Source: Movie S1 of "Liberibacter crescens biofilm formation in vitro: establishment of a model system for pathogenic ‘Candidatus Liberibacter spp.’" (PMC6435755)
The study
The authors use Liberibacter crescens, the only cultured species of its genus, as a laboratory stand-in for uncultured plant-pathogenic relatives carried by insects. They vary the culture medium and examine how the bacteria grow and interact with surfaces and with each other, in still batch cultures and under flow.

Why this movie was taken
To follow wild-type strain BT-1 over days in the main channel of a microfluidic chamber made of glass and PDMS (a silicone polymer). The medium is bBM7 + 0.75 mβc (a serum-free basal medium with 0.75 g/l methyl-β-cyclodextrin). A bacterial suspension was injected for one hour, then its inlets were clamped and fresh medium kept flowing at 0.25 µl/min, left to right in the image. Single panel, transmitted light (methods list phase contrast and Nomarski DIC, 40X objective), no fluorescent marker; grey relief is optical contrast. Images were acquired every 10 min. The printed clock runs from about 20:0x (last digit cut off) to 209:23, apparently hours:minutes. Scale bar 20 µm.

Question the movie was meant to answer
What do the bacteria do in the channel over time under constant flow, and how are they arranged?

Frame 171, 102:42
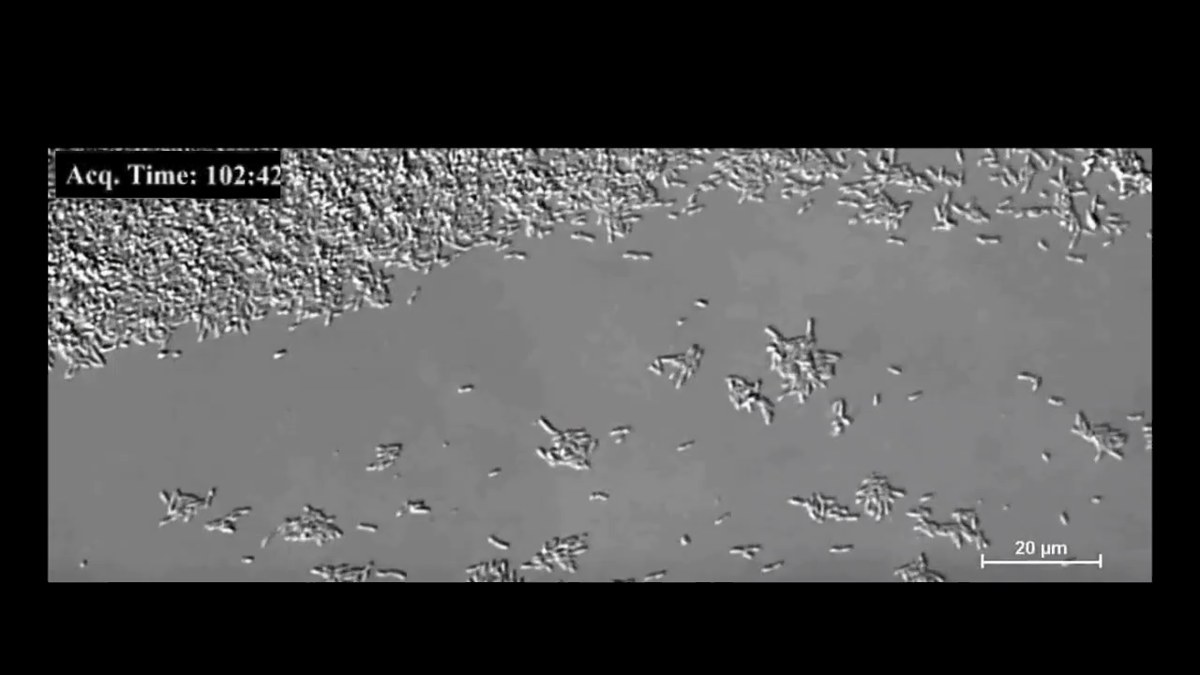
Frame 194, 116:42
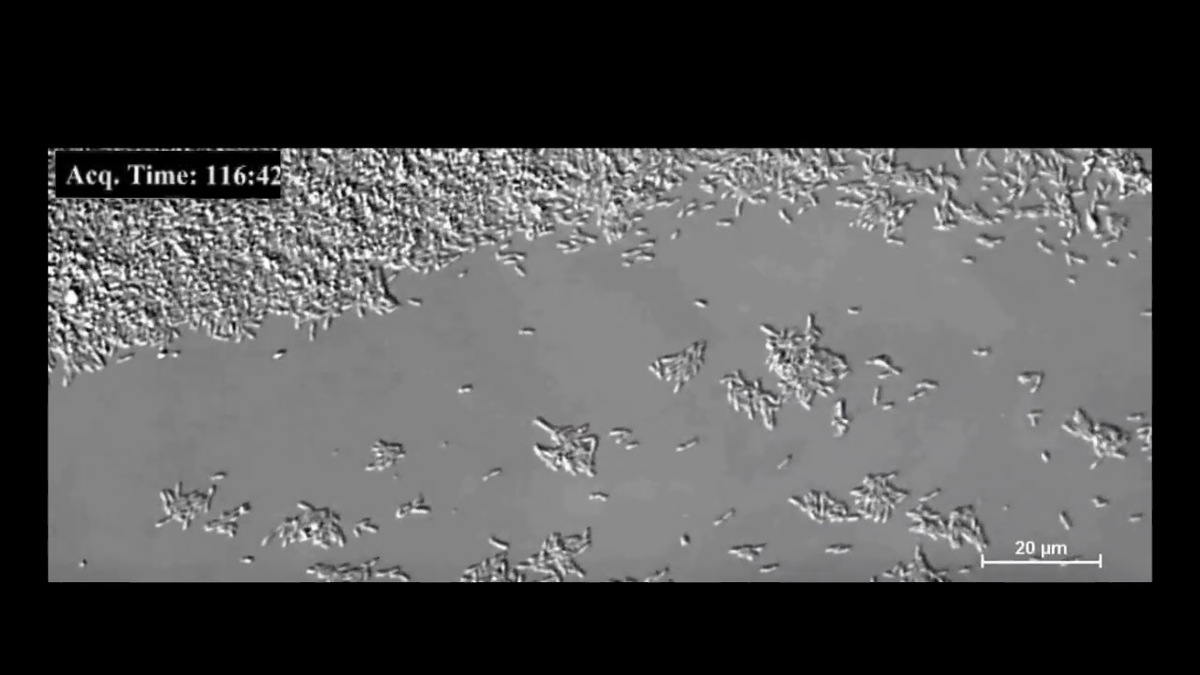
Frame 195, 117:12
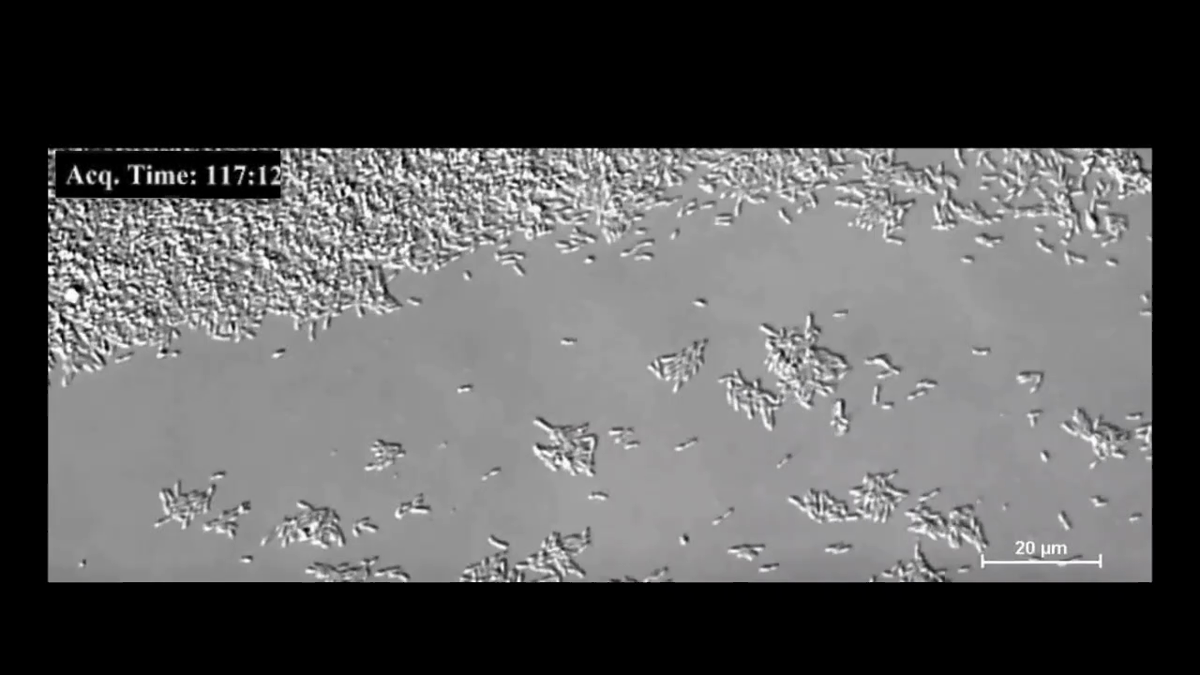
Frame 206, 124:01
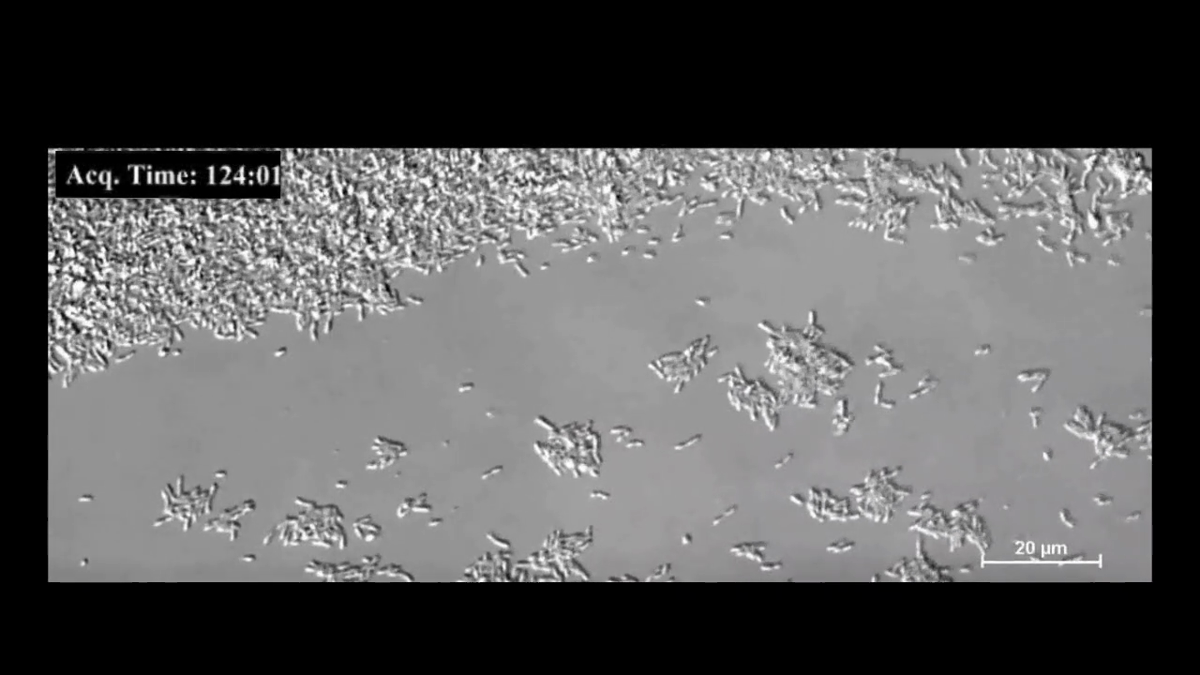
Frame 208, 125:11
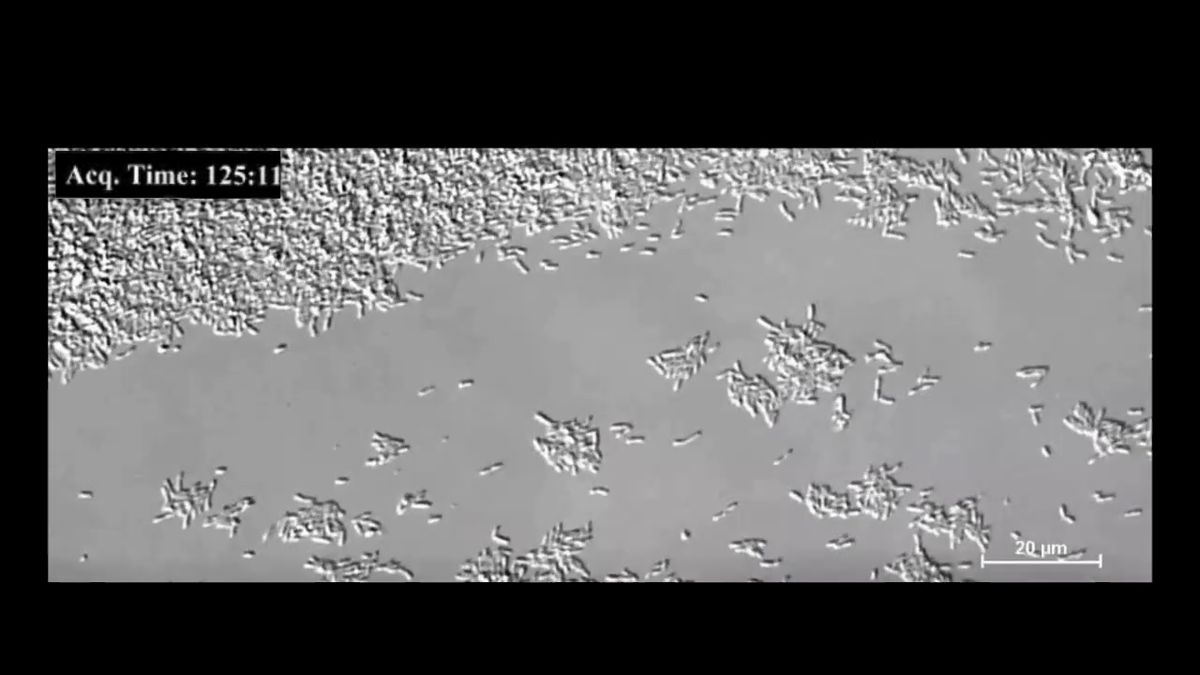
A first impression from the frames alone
A loose rod moves upstream against steady flow. A single rod lies farther upstream in successive frames after about 111 h. By the notes it covers about 12 µm between 114:12 and 116:42, then about 2 µm more by 117:12. It slips back a few µm and is gone by about 118 h. Drag cannot move a cell upstream, and pivoting about one pole could explain only a few µm. Known: BT-1 twitches on agar with Tad pili. Inferred: pilus-driven crawling under flow, which would matter for insect-borne relatives that live in moving fluid. The weak point is identity, because frames are about half an hour apart and unrelated release and capture could imitate a track.

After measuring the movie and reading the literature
A supposedly non-motile bacterium crawls against the flow
In a channel where liquid flows steadily to the right, one Liberibacter crescens cell (the only one found to do so) went about 52 µm downstream, then about 22 µm back upstream in five hours while a second loose cell went downstream, although the paper says no active movement was seen.

What is missing comes first. The upstream run is one cell in one movie, sampled every 30-40 min. No mutant, pilus label, flow tracer or fast imaging exists here, so the cause is untested, and the other movie cannot test it.

The paper treats Liberibacter crescens as a cell that sticks, divides and piles up passively, and says no active movement was seen. In its own flow movie, one loose rod above the mid-channel star cluster moves 22 µm against the stated flow between 111:52 and 117:12, in ten successive frames that are almost perfectly ordered. It then slips back a little and is gone. The first reader's worry was identity. Followed backwards, the same lone object is found in 28 of 29 frames from frame 168; it first goes 52 µm downstream and then turns. Its mean step is 3.9 µm, against 20 µm when the positions are shuffled in time, with no shuffle of 20,000 as short. Chance landings would not give this, though a chain of cells each landing near the last cannot be strictly excluded.

Drift is excluded: four settled cells stay within 0.04-0.06 µm sd. A reversed flow is unlikely: in frames 190-195 a second loose rod goes 21 µm downstream while the first goes 15 µm up, 46-82 µm away. That second track is shorter and less secure. Growth or pivoting reaches only about a cell length.

The most likely account is an attached cell pulling itself along. It usually looks shorter than settled cells, which fits standing on one end, but the second mover does not look short. Tad pili are the natural motor: BT-1 twitches on agar and a motor mutant spreads less, and in Caulobacter the same pilus type drives walking against flow. Against this, BT-1 pili were not seen in shaken broth.

An upstream preference is not supported. The whole track nets 35 µm downstream, and an undirected walk with the same step sizes gives such an upstream run 37% of the time. The upstream steps are bunched rather than scattered (0.06% in step-order shuffles), so the cell kept its direction for hours. Other loose cells step downstream more often than up, 20 to 6, and only 1 of 6 longer tracks runs upstream. Two-way wandering is the fair description.

Upstream pilus crawling is known in other bacteria, and twitching zones are known in this strain. I found no report of a single Liberibacter cell crawling, or moving against flow. Imaging every few seconds at several flow rates would settle it.

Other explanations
1. Flow paused or locally eddying, with a weakly held cell wandering passively (about 15%). Against: the second rod goes 21 µm downstream while the first goes 15 µm up, settled cells stay put, and the paper states constant 0.25 µl/min. For: the two cells are 46-82 µm apart, flow was not measured, and the undirected-walk test does not distinguish a passive walk. No tracer test can be run.
2. Different cells released and captured in turn (about 7%): time-shuffle and frame-shift nulls reject chance placement, but they do not exclude a chain of cells each landing near the last. Only faster imaging could.
3. Pivoting or growth (under 3%): reach is about a cell length, not 22 µm.
4. Stage drift, registration or video artefact (under 1%): settled cells sd 0.04-0.06 µm; no duplicated frames.
5. Flagellar push instead of pili (about 10% of the active case): Lcr swims in soft agar, but a few µm per half hour in the surface focal plane does not look like swimming.

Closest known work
Nearest in organism: PMC8513845 (opened by passages and one 12,000-character stretch). Same strain BT-1; swimming and Tad twitching shown as 3-week spreading zones on agar. Differs: bulk zones; no single-cell or flow assay of Lcr in the passages read.
Nearest in behaviour: PMC6581867 (opened by passages). Caulobacter Tad pili drive upright walking against flow. Differs: other species; steps up to 500 nm, a few µm in all, over minutes.
PMC12393216 (opened by passages): Thermus upstream travel by type IV pili, up to 1 mm in 30 min; it cites Xylella (Meng 2005) and Pseudomonas (Shen 2012). Differs: other organism, directed.
PMC1196070 and PMC3388212: tried, not in the open collection; known only through citations.
PMC6590827 (opened by passages): Lcr in flow chambers; no cell movement in the passages found.
LEFT AS NEW: one Liberibacter cell followed on a surface in flowing liquid, going tens of µm both ways. Searches for Lcr motility, flow or upstream movement found no such report.

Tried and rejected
Rejected: chance release and capture; drift; whole-lane flow reversal; a population-wide upstream tendency (all loose-cell links 14 up, 34 down; without this cell 6 up, 20 down); a directed upstream preference for this cell (undirected walk p = 0.37). Not accepted: a possible second upstream mover at frames 215-218, with unclear identity beside a cluster; one upstream step at frames 198-199, after a jump of over 100 px. Loose cells inside dense biofilm could not be separated and were not counted.

